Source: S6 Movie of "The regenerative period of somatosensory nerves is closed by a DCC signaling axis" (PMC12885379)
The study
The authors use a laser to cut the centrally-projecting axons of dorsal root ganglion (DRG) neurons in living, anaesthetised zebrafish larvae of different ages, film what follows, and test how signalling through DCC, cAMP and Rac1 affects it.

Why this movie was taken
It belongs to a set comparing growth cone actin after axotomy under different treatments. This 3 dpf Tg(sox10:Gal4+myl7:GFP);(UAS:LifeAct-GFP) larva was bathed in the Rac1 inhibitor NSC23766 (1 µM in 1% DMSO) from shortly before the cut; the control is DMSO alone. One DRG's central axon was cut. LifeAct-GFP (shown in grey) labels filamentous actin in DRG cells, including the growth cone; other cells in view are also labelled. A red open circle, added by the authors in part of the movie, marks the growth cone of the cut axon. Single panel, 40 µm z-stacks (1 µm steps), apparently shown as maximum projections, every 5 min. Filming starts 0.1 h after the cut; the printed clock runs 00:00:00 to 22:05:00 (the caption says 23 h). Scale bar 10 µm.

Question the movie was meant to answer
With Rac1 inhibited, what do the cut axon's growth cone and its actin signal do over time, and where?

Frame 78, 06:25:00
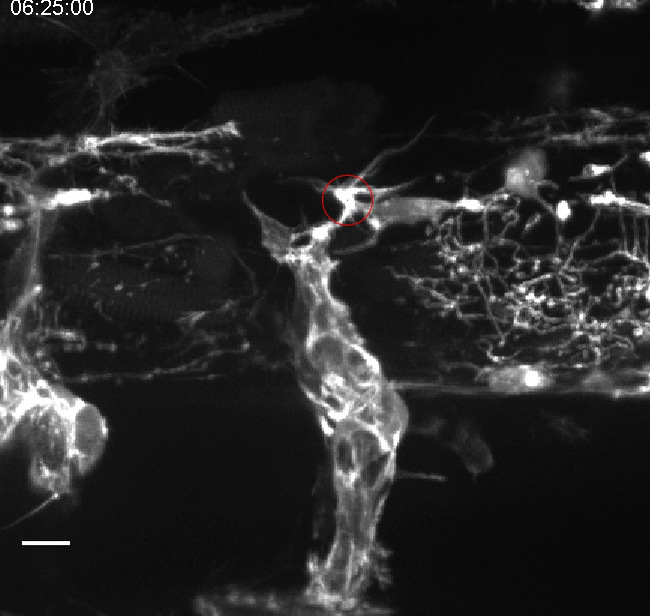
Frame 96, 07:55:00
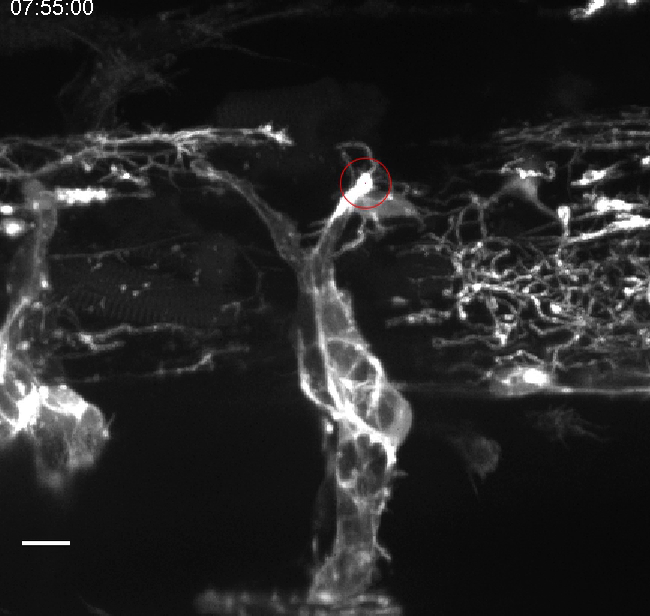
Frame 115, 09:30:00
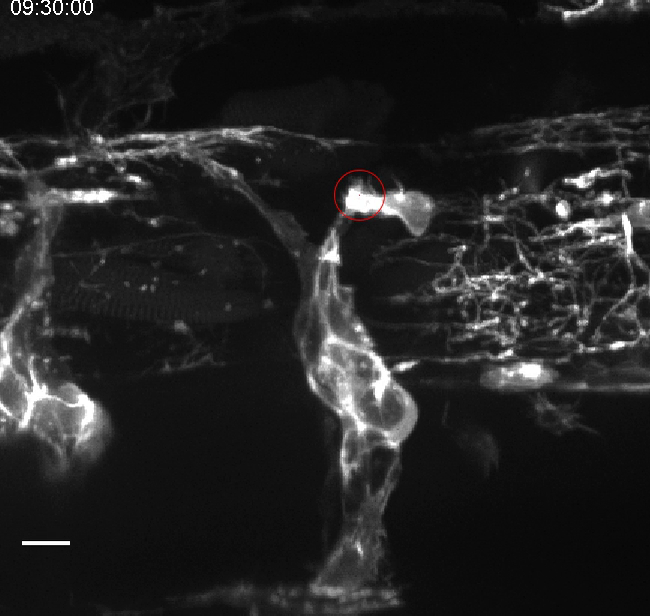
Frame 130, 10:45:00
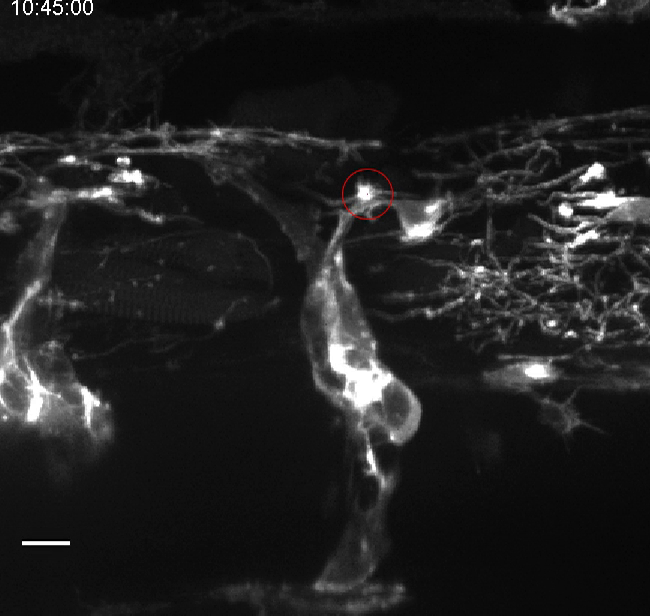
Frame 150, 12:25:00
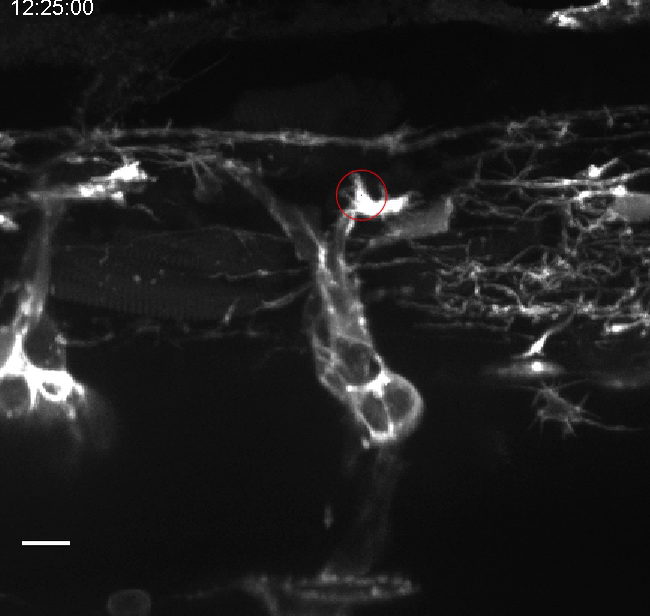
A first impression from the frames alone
Actin at the circled site and in the neighbouring glial cell alternates: one is bright while the other is dim. Seen: the circled site flares at 05:40. At 06:15 it is nearly empty while the glial rear is bright. The site is dense from 06:25 to 09:30. At 10:05-10:45 the site is small and the glial cell carries bright patches. At 11:20-12:25 the site is large and the glial body dim; at 13:15-14:30 the site is dim and the glial cell bright; at 15:05-15:45 this reverses again; by 17:05 the site is weaker and the glial cell has two bright arms. Inference: either much of the 'growth cone' actin is the leading edge of the glial cell switching between front and rear contraction, or two cells in contact alternate their protrusion and contraction. The first would change any measurement of focus duration at this site; the second would be an undescribed axon-glia coupling. The match at 07:30-08:50 is less clear because the two overlap.

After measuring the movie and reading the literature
Marked axon tip and neighbouring glia brighten alternately
In one movie of a cut zebrafish sensory axon, the bright actin spot marked as the axon's growing tip and the actin in a glial cell that has touched it were oppositely bright or dim in 76 of 97 frames, but whether this is one cell, two coupled cells or coincidence is untested.

What cannot be told comes first. One reporter colour in a projection cannot assign actin to axon or glia, the sample is one pair of cells, and the test most relevant to a single-cell explanation went against it: the alternation is as strong when the marked spot is better joined to the DRG stalk (rho -0.82, 61 frames) as when joined to the glial soma (-0.63, 36 frames).

What is seen. A sox10+ cell, probably of the oligodendrocyte lineage, moves in process-first and touches the marked tip of the cut axon at frames 63-66. The tip's actin, weak before contact (mean 50-64), flares at frame 69 and then stays at 123-132 except for a brief dip at 76-77. Afterwards the marked spot and the glial soma are in opposite states in 76 of 97 frames, with five state changes each. Field brightness, DRG brightness and time do not account for it (partial rho -0.68 and -0.76), nor does a phase-randomised null (p 0.0005).

What weakens it. With a small soma core, rho over the whole window is only -0.33. In 55 of 140 frames the two lie within 50 px. Frame-to-frame changes correlate weakly (-0.13 to -0.25). The focus is saturated. Searches across other movies find values down to -0.78 by chance of choice. None of 5 other movies repeats it, though none had the same geometry (16-20, 36, 37).

What it may mean. In 17 of 17 frames of 110-126 the brightest path from the spot runs to the glial soma, and the spot visibly stretches into a bar entering it. Some glial actin inside the circle then is likely (about 80%, inferred). But only 7 of 25 and 3 of 16 frames of the later bright episodes are soma-linked, and the first episode (34 of 38) overlaps too much to count. S5 shows tip foci without a soma. So I give about 40% to one glial cell shifting actin as the main cause, 28% to coupled cells, 25% to coincidence.

In print. Fig 5A's top NSC23766 trace appears to be this movie and plots the circle half, with two peaks bracketed as stable invadopodia. I found no treatment of glial signal within the measurement in the passages read (23, 30, 39, 43). This is presumably one of seven animals and does not overturn the group result; cortactin at a focus in another NSC23766 animal (Fig 5F) fits axonal invadopodia. Contact at this site is known from development with the same reporter (PMC9207214). New here is only the opposite-phase actin and its overlap with a growth-cone measurement in one movie.

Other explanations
1) Axon and glial cell, as two cells in contact, alternate their actin: about 28%. For: -0.82 in DRG-linked frames; 183-190 focus clearly on the DRG stalk. Against: one pair, 5 state changes, no repeat, no perturbation.
2) Two independent pulsing cells, coincidence: about 25%. For: few cycles, comparable rho found by searching other movies. Against: location named beforehand, phase-randomised p 0.0005 (which still treats one animal as the sample).
3) ROI overlap/clipping: contributes in 79-109; not enough alone, since a 14 px soma core still gives -0.75 in 123-206.
4) Imaging artefact (field brightness, bleaching, drift): below 5% by partial rho; opposite depth shifts of the two objects are not excluded without z-planes. Rivals 3 and 4 with anything unlisted: about 7%.

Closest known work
PMC9207214 (opened by passages): nearest. Same reporter line; OPCs migrate to and contact the DREZ in uninjured 48-72 hpf larvae (6 of 6 animals); says OLCs and sensory neurons both carry LifeAct-GFP but are "separated spatially". Same: approach and contact. Left as new: contact with a regenerating tip, opposite-phase actin, and frames where the two are not spatially separable in the published projection.
PMC6996490 (opened by passages): same axotomy and LifeAct peak-duration measure; no glial contribution found in the passages.
Not opened, abstracts only: PMC6362287 and PMC4181976; PMC7490296, PMC5331215, PMC4289176 on alternating leading-process/soma steps or leading-process actomyosin in migrating neurons; PMC3648797 on OPC migration.

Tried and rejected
Rejected: field brightness, DRG brightness and time as cause (9, 38); glial lead or lag (21); rho as exceptional in itself (22); "the focus is always glial" (38, 40). Withdrawn from my first draft: "ROIs are separate in 123-206" (they are clipped in about half those frames), the 60% weight on a single glial cell, and any use of 79-109 linkage as evidence, because soma and circle overlap there. First reader's 06:15 "glial rear bright" is a patch at the cell's right end; the site was glial-joined and bright just before, in 72-75.

